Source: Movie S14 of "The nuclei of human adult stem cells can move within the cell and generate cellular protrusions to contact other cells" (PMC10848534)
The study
The authors culture human bone marrow-derived mesenchymal stem cells, expose them to a neural induction medium (retinoic acid and dibutyryl cAMP, after two days in serum-free medium), and use live imaging and confocal microscopy to examine their nuclei during neural-like differentiation.

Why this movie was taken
It is one of a set of time-lapse examples following individual nuclei after induction. Cells were transfected with H2B-eGFP, a histone fusion that labels chromatin, so green shows the nucleus; the rest of the cell is not labelled. This is a single panel with the fluorescence channel only; a companion movie adds phase contrast. Widefield microscope, 40X objective, one image every 10 min within the first 70 h after induction medium was added. The file repeats images: about 418 of 3030 frames are distinct. No clock or scale bar is visible in the first and last frames, so exact start and end times are not known.

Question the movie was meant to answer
What happens, if anything, to the shape and position of the nucleus over time after neural induction?

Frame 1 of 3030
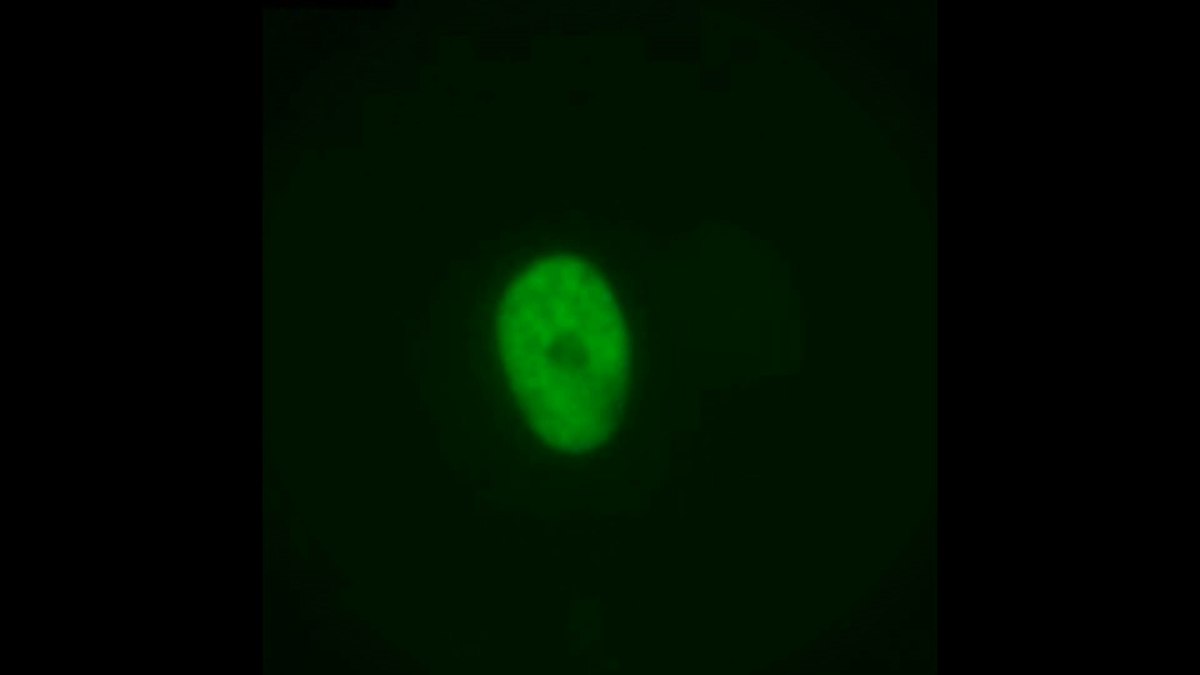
The system is the interphase nucleus of a human bone marrow mesenchymal stem cell, seen through H2B-eGFP, which is built into nucleosomes and so reports where chromatin lies. In spread, adherent cells generally, the nucleus is flattened by a perinuclear actin cap, resists deformation through lamin A/C and its own chromatin, and is positioned by microtubule motors and actomyosin acting through LINC complexes in the envelope. Retinoic acid acts on nuclear receptors to change transcription, while dibutyryl cAMP activates PKA, which in many cells lowers RhoA-driven contractility and dismantles stress fibres. Induction could therefore alter both the chromatin programme and the forces that shape and place the nucleus; the movie tests whether shape and position change.

At the start, this nucleus is a smooth ovoid, about one and a half times longer than wide and slightly narrower at one end, with no lobes, deep folds or micronuclei. Its chromatin is decondensed and finely mottled, so the cell is not in mitosis or apoptosis. One prominent chromatin-poor region near the centre is most probably a nucleolus. The even outline suggests balanced forces on the envelope, but the cell body is unlabelled, so cell shape and the nucleus's place within it cannot be judged.

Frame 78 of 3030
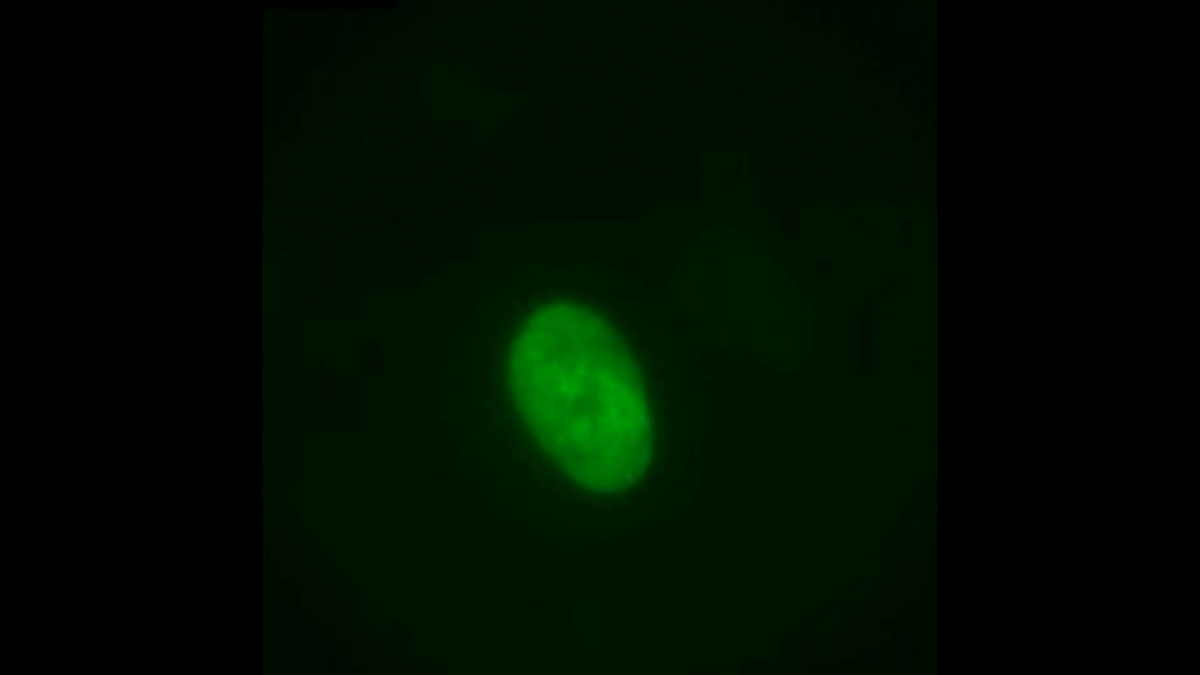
The nucleus is being moved and turned as a nearly rigid body. Over roughly 1.8 h, estimated from the fraction of distinct images, it travels about a quarter of its length toward its narrower end, in uneven steps. It first straightens slightly, then swings back and past its starting orientation, with the largest turn at the end. A faint neighbouring object, perhaps an out-of-focus nucleus, shifts much less, so stage drift is an unlikely explanation. The ovoid keeps its size, elongation and smooth outline, so the envelope is not being visibly folded or squeezed.

The reversal suggests changing, off-centre forces, probably from dynein and kinesin on microtubules or from actomyosin acting through LINC complexes. Without a cell outline, migration of the whole cell could equally carry the nucleus along.

The probable nucleolus becomes less distinct and a brighter chromatin band appears beside it. Local chromatin rearrangement is possible, but tilt or a focus change could also do this.

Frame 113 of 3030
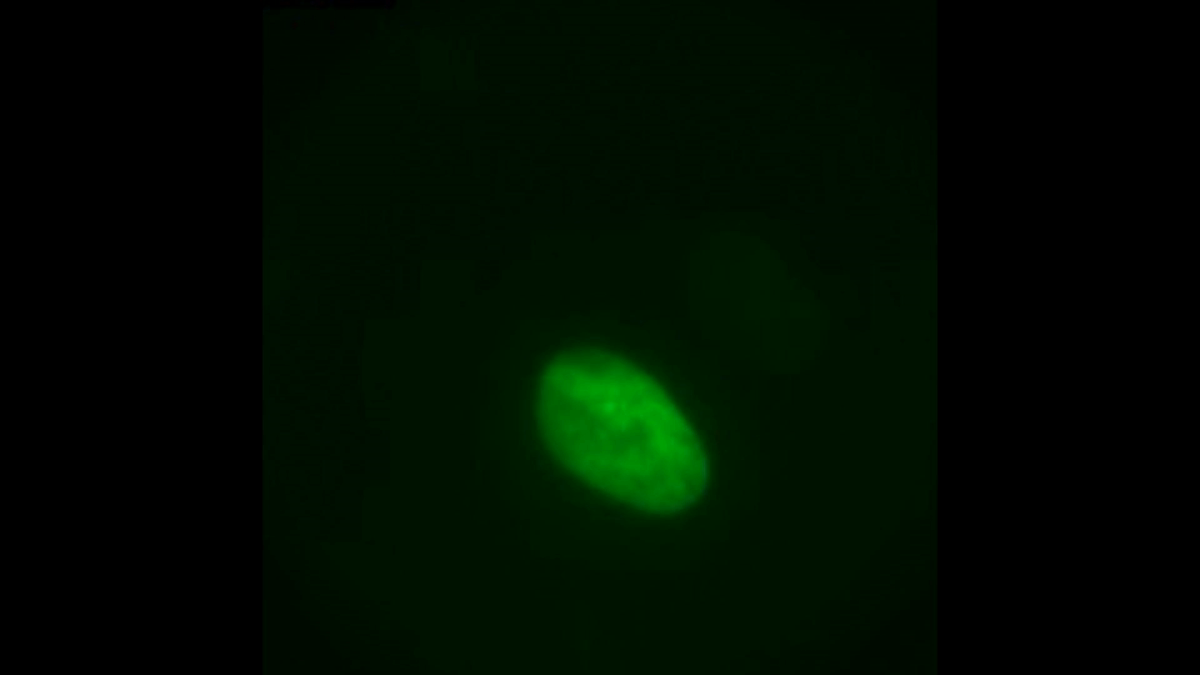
The nucleus makes another burst of rotation, then nearly stops. Over about 50 min, estimated from the distinct images, it turns roughly 20-25°, mostly in the first 30 min, and shifts by about a quarter of its length. The faint neighbour again moves far less. Its narrower end swings toward the neighbour's side while size and elongation hold, so the envelope transmits the force without obvious buckling. This stop-and-go pattern fits a brief imbalance of microtubule-motor or actomyosin pull that then settles, although whole-cell turning remains possible.

Inside, a brighter H2B band runs along one flank, with dimmer chromatin on the other, and it turns with the outline. It persists across successive images, so it is not flicker. Widefield signal sums through depth, so the band could mean denser chromatin, a thicker ridge or shallow envelope fold, or tilt. The probable nucleolus is distinct again beside it, which makes its earlier fading more likely a tilt or focus effect than nucleolar loss.

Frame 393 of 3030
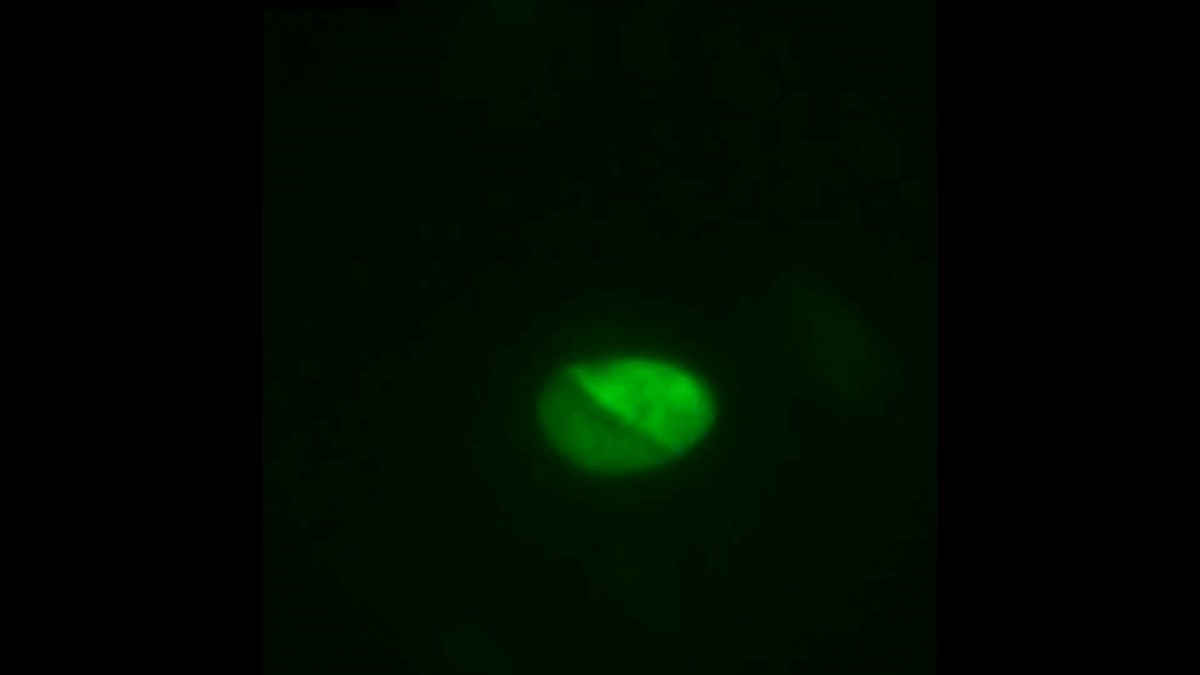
The nucleus changes from a body that mainly turns into one that folds as its cell begins to gather up. Over roughly 6.4 h, estimated from the distinct images, it turns slowly by about 20° with little net travel, keeping its long ovoid shape. The flank band then sharpens into an oblique edge, and only in about the last half hour does the outline become shorter and blunter, covering roughly a tenth less area. A straight crease now separates a bright part from a dim one. Because widefield signal sums through depth, less area plus a brighter side fits one part of the nucleus overlapping another, or standing higher, better than chromatin loss. Regional compaction or tilt alone would less easily give so sharp a border.

In the companion phase-contrast movie of this nucleus, a dark line continues the crease beyond the nuclear edge, and granular cytoplasm gathers into a dome on the bright side. The bright part is therefore probably being drawn up with the contracting cell body while the dim part stays flat; slack envelope or an actin cable along that line could set the crease, and neither is labelled. Chromatin shows no mitotic condensation or fragmentation, and a probable nucleolus remains visible.

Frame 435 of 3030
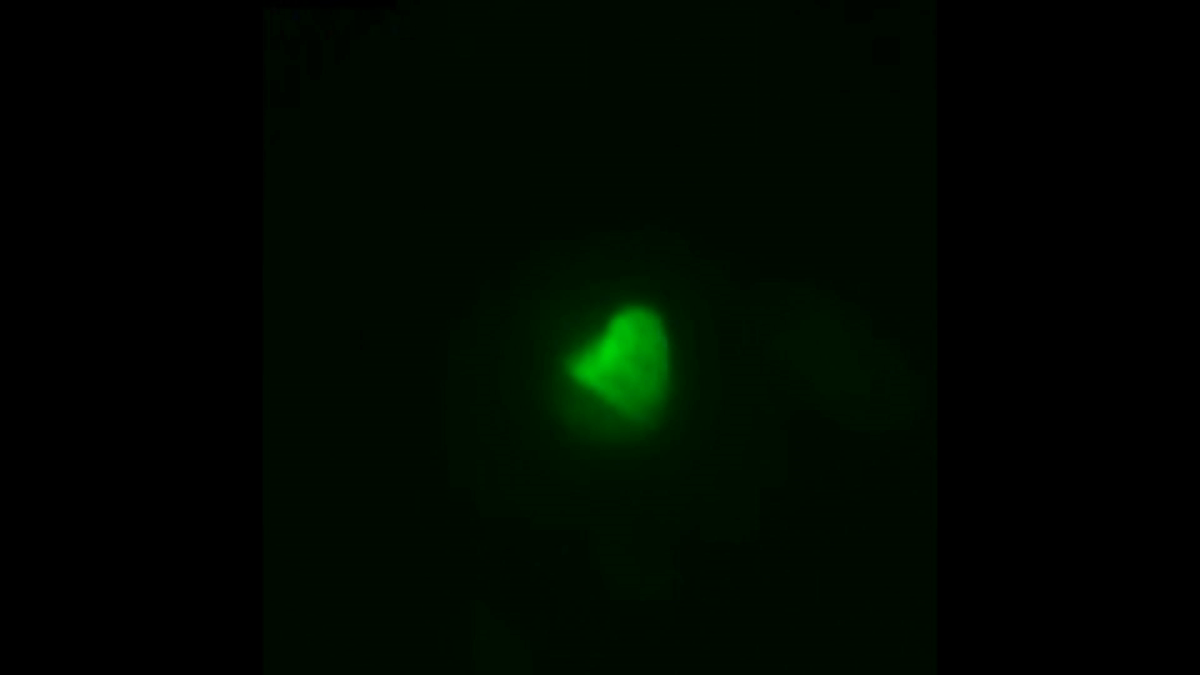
The nucleus collapses quickly from a creased ovoid into a compact, angular body, then largely holds that form. Over roughly 1 h, estimated from the distinct images, most of the change comes in the first 20 min: its long axis shortens, the bright part covers about 40% less area and the whole outline, dim part included, about 30% less, and it develops a pointed corner and a rounded lobe with a shallow indentation between them. The straight crease keeps nearly the same direction, which supports folding of the existing nucleus rather than simple rotation. The dimmer part shrinks and blurs, so it probably lies at another depth, although background and neighbour also dim and may exaggerate the contrast.

So fast a change probably reflects altered force rather than a new gene programme. In the companion phase-contrast movie the cell rounds up at this moment, leaving the nucleus at one side of the granular cytoplasm, and in earlier work most cells in such cultures became spherical within 12 h of induction (PMC9712539). Loss of the tension that flattens the nucleus would then let it thicken and its lamina buckle; local cytoskeletal squeezing could also contribute. Early apoptotic shrinkage is not excluded, but chromatin remains mottled, without the dense clumps or fragments of late apoptosis.

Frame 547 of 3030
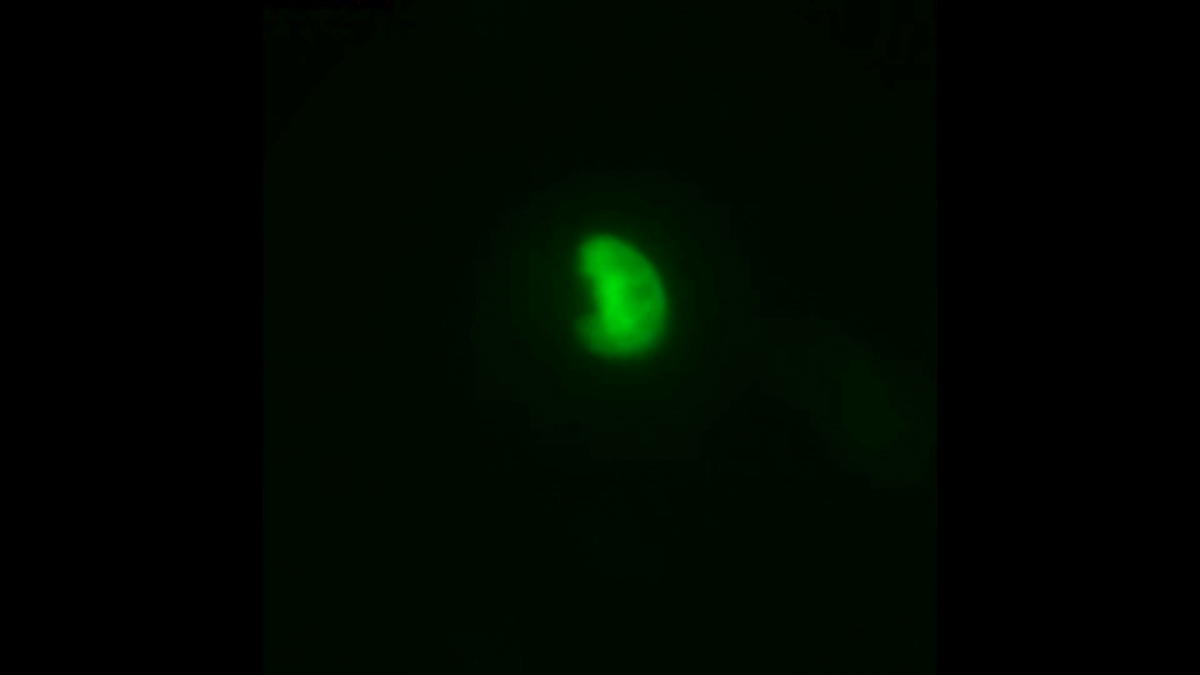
The nucleus keeps remodelling: its fold opens while a flank indentation deepens, turning an angular body into a kidney shape. Over roughly 2.6 h, estimated from the distinct images, it lengthens slightly at first with the crease intact. Near the middle the crease disappears, and the dim part sharpens and evens out with the rest, which supports it having lain at another depth. The nucleus then shortens, its pointed corner rounds, and a notch remains between two lobes, lined by the brightest H2B signal.

That brightness could be compressed chromatin or a thick rim of folded nucleus. In the companion phase-contrast movie the notched flank faces the rounded, granular cytoplasm and the convex flank follows the cell edge, so the nucleus is probably moulded between the cytoplasmic mass and the cortex. A centrosomal microtubule array or actin bundle at the notch could add to this; neither is labelled. A peripheral, kidney-shaped nucleus has been described before in rounded cells of this kind (PMC9712539).

The nucleus also travels about half its length while the neighbour moves away, so this is not stage drift. Continued reshaping, without chromatin clumps or fragments, makes the apoptotic shrinkage considered earlier less likely.

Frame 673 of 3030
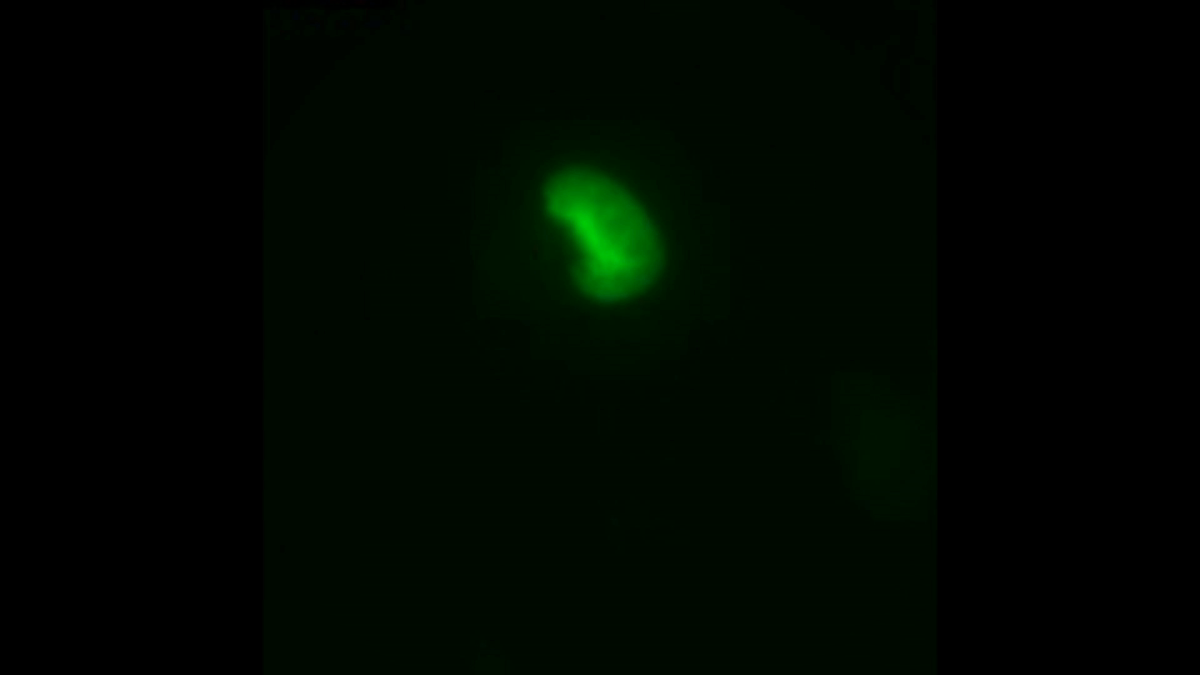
The nucleus now keeps its kidney shape while it is turned and carried, so the notch has become a lasting feature rather than a passing dent. Over roughly 2.9 h, estimated from the distinct images, the nucleus first swings slightly one way and drifts little. It then reverses, travels about half its length away from the neighbour, and turns roughly 25° in the last half hour. The neighbour moves the opposite way, so stage drift cannot explain this.

The notch and its bright H2B ridge turn with the nucleus. In the companion phase-contrast movie the nucleus is shifting along the edge of the rounded cell, with the notch still facing the granular cytoplasm, so turn and travel are probably one movement around the cell's rim. The indentation may therefore be kept by the cytoplasm it rests against, by a cytoskeletal array anchored there, or by a lamina that has settled into a fold.

The nucleus also lengthens and covers somewhat more area, while its chromatin signal dims away from the ridge. Partial reflattening would spread the same chromatin thinner, though bleaching or focus could contribute. This recovery further weakens the apoptotic reading.

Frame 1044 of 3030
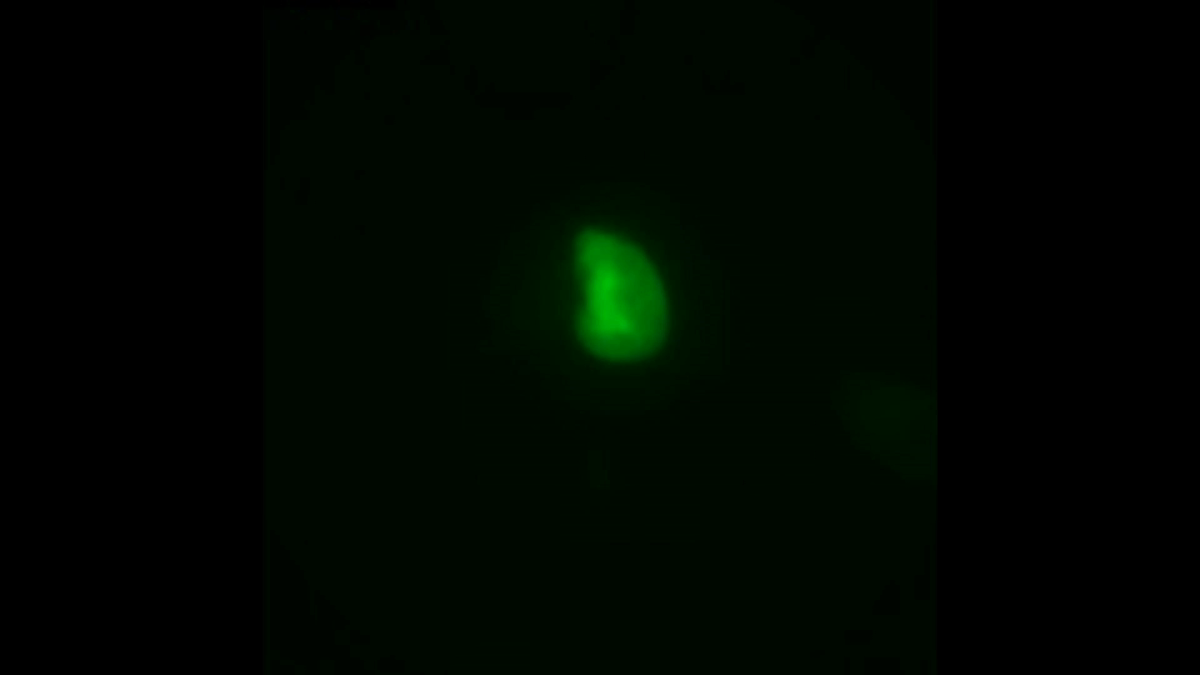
The nucleus rocks back and forth as it is carried, while its notch partly relaxes. Over roughly 8.5 h, estimated from the distinct images, its long axis repeatedly reverses through about 15-40°, and the notch stays on the same flank. Such swings suggest competing pulls that alternate in strength, probably from microtubule motors or actomyosin, rather than steady one-way torque, though the unlabelled cell body could itself be turning. Net travel is only about 0.4-0.5 nuclear lengths because the early movement reverses. The later movement carries it closer to the neighbour, which shifts separately.

From about the middle onward, the notch becomes shallower and one end tapers, giving a nearly straight-sided, D-like outline. The bright H2B ridge persists, now set inside the edge with dimmer chromatin outside it. This favours a retained envelope fold or thickened region over simple rim compression, and qualifies the earlier note: the notch's depth is adjustable even though its flank is stable. Chromatin remains interphase-like, without fragmentation.

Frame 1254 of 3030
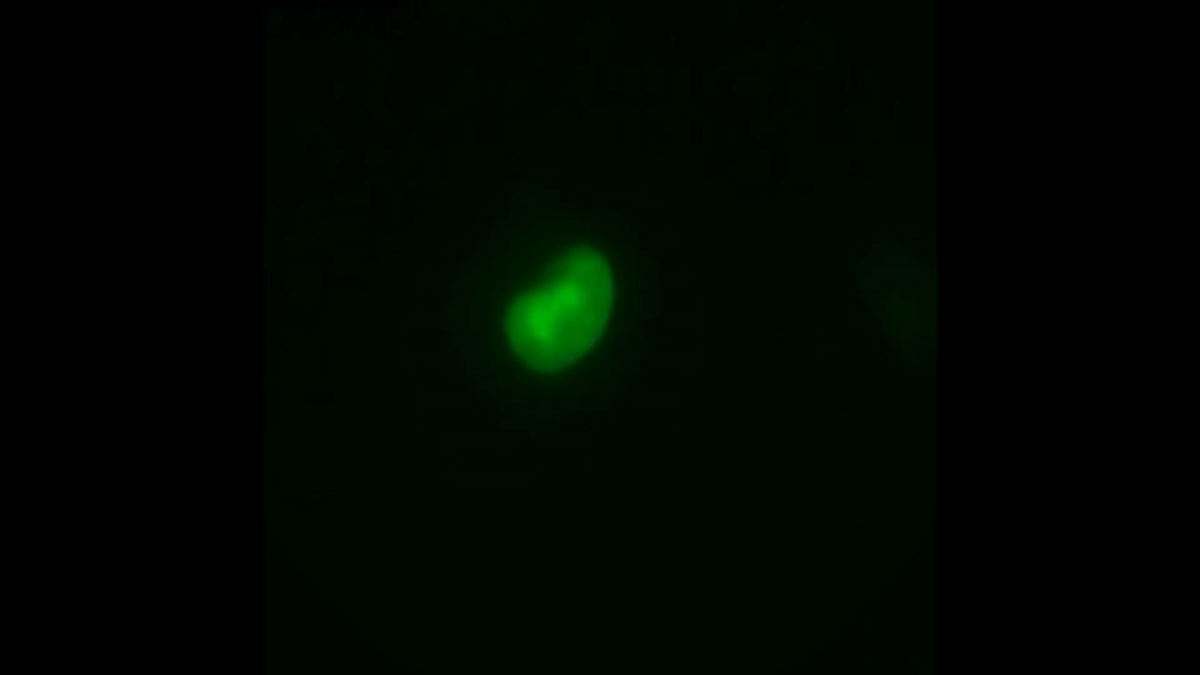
The nucleus makes its largest swing of this recent rocking phase, and its notch stays with it. Over roughly 4.8 h, estimated from the distinct images, it first wobbles by up to about 15°. In about the last 1.6 h it turns 50-60° in one direction, while net travel of nearly half its length carries it away from the neighbour. That neighbour shifts in a different direction, so stage drift does not explain the motion.

The notch becomes more distinct again early on and is still clear at the end, supporting the view that its depth is adjustable while its flank is fixed. The bright H2B ridge turns with it and becomes patchier, with a dim margin outside it at the notch. A retained envelope fold fits this. In the companion phase-contrast movie the nucleus starts to move around the edge of the rounded cell, its notch still toward the granular cytoplasm, so a renewed imbalance of cytoskeletal pull probably drives it along the rim; rolling of the whole cell is less likely but not excluded. Size changes little and chromatin stays interphase-like, so this is repositioning without another collapse.

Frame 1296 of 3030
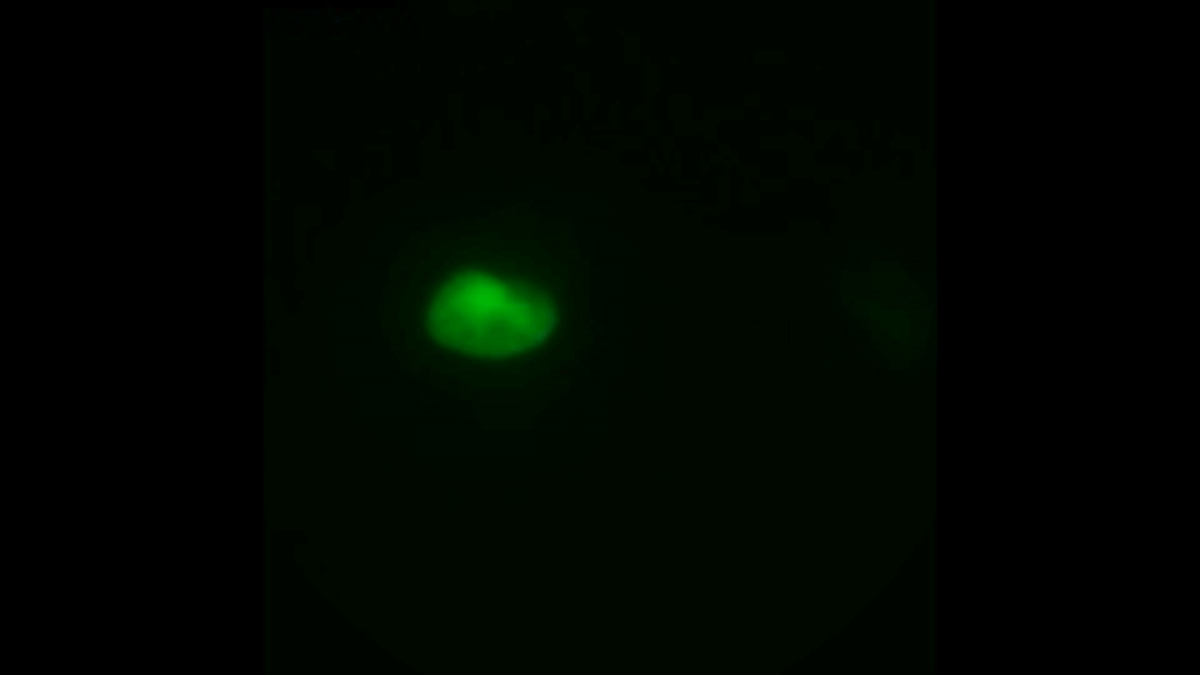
The nucleus is in a rapid burst of turning and transport, and its retained fold is being reshaped as it moves. Over roughly 1 h, estimated from the distinct images, it turns about 60° in two quick steps separated by a slight turn back. It also travels about half its length away from the neighbour, which shifts much less, so stage drift cannot account for the motion. In the companion phase-contrast movie it is passing around the edge of a rounded, granular cell body, so this is movement along the cell's rim. That fits short-lived, unbalanced pulls from microtubule motors or actomyosin, although rolling of the whole cell is not fully excluded.

The indented flank turns with the nucleus, staying toward the cytoplasm, but not as a rigid shape. The two bright H2B patches beside the notch merge into one broad patch, the notch briefly flattens, and it then returns as an off-centre shoulder beside a bulging bright lobe. A blurred, dim margin beyond the ridge suggests part of the nucleus lies at another depth. The fold has probably shifted, or the nucleus has rolled about its long axis; fusion of chromatin domains is less likely. Length and overall size fall by no more than about a tenth, so this is not another collapse.

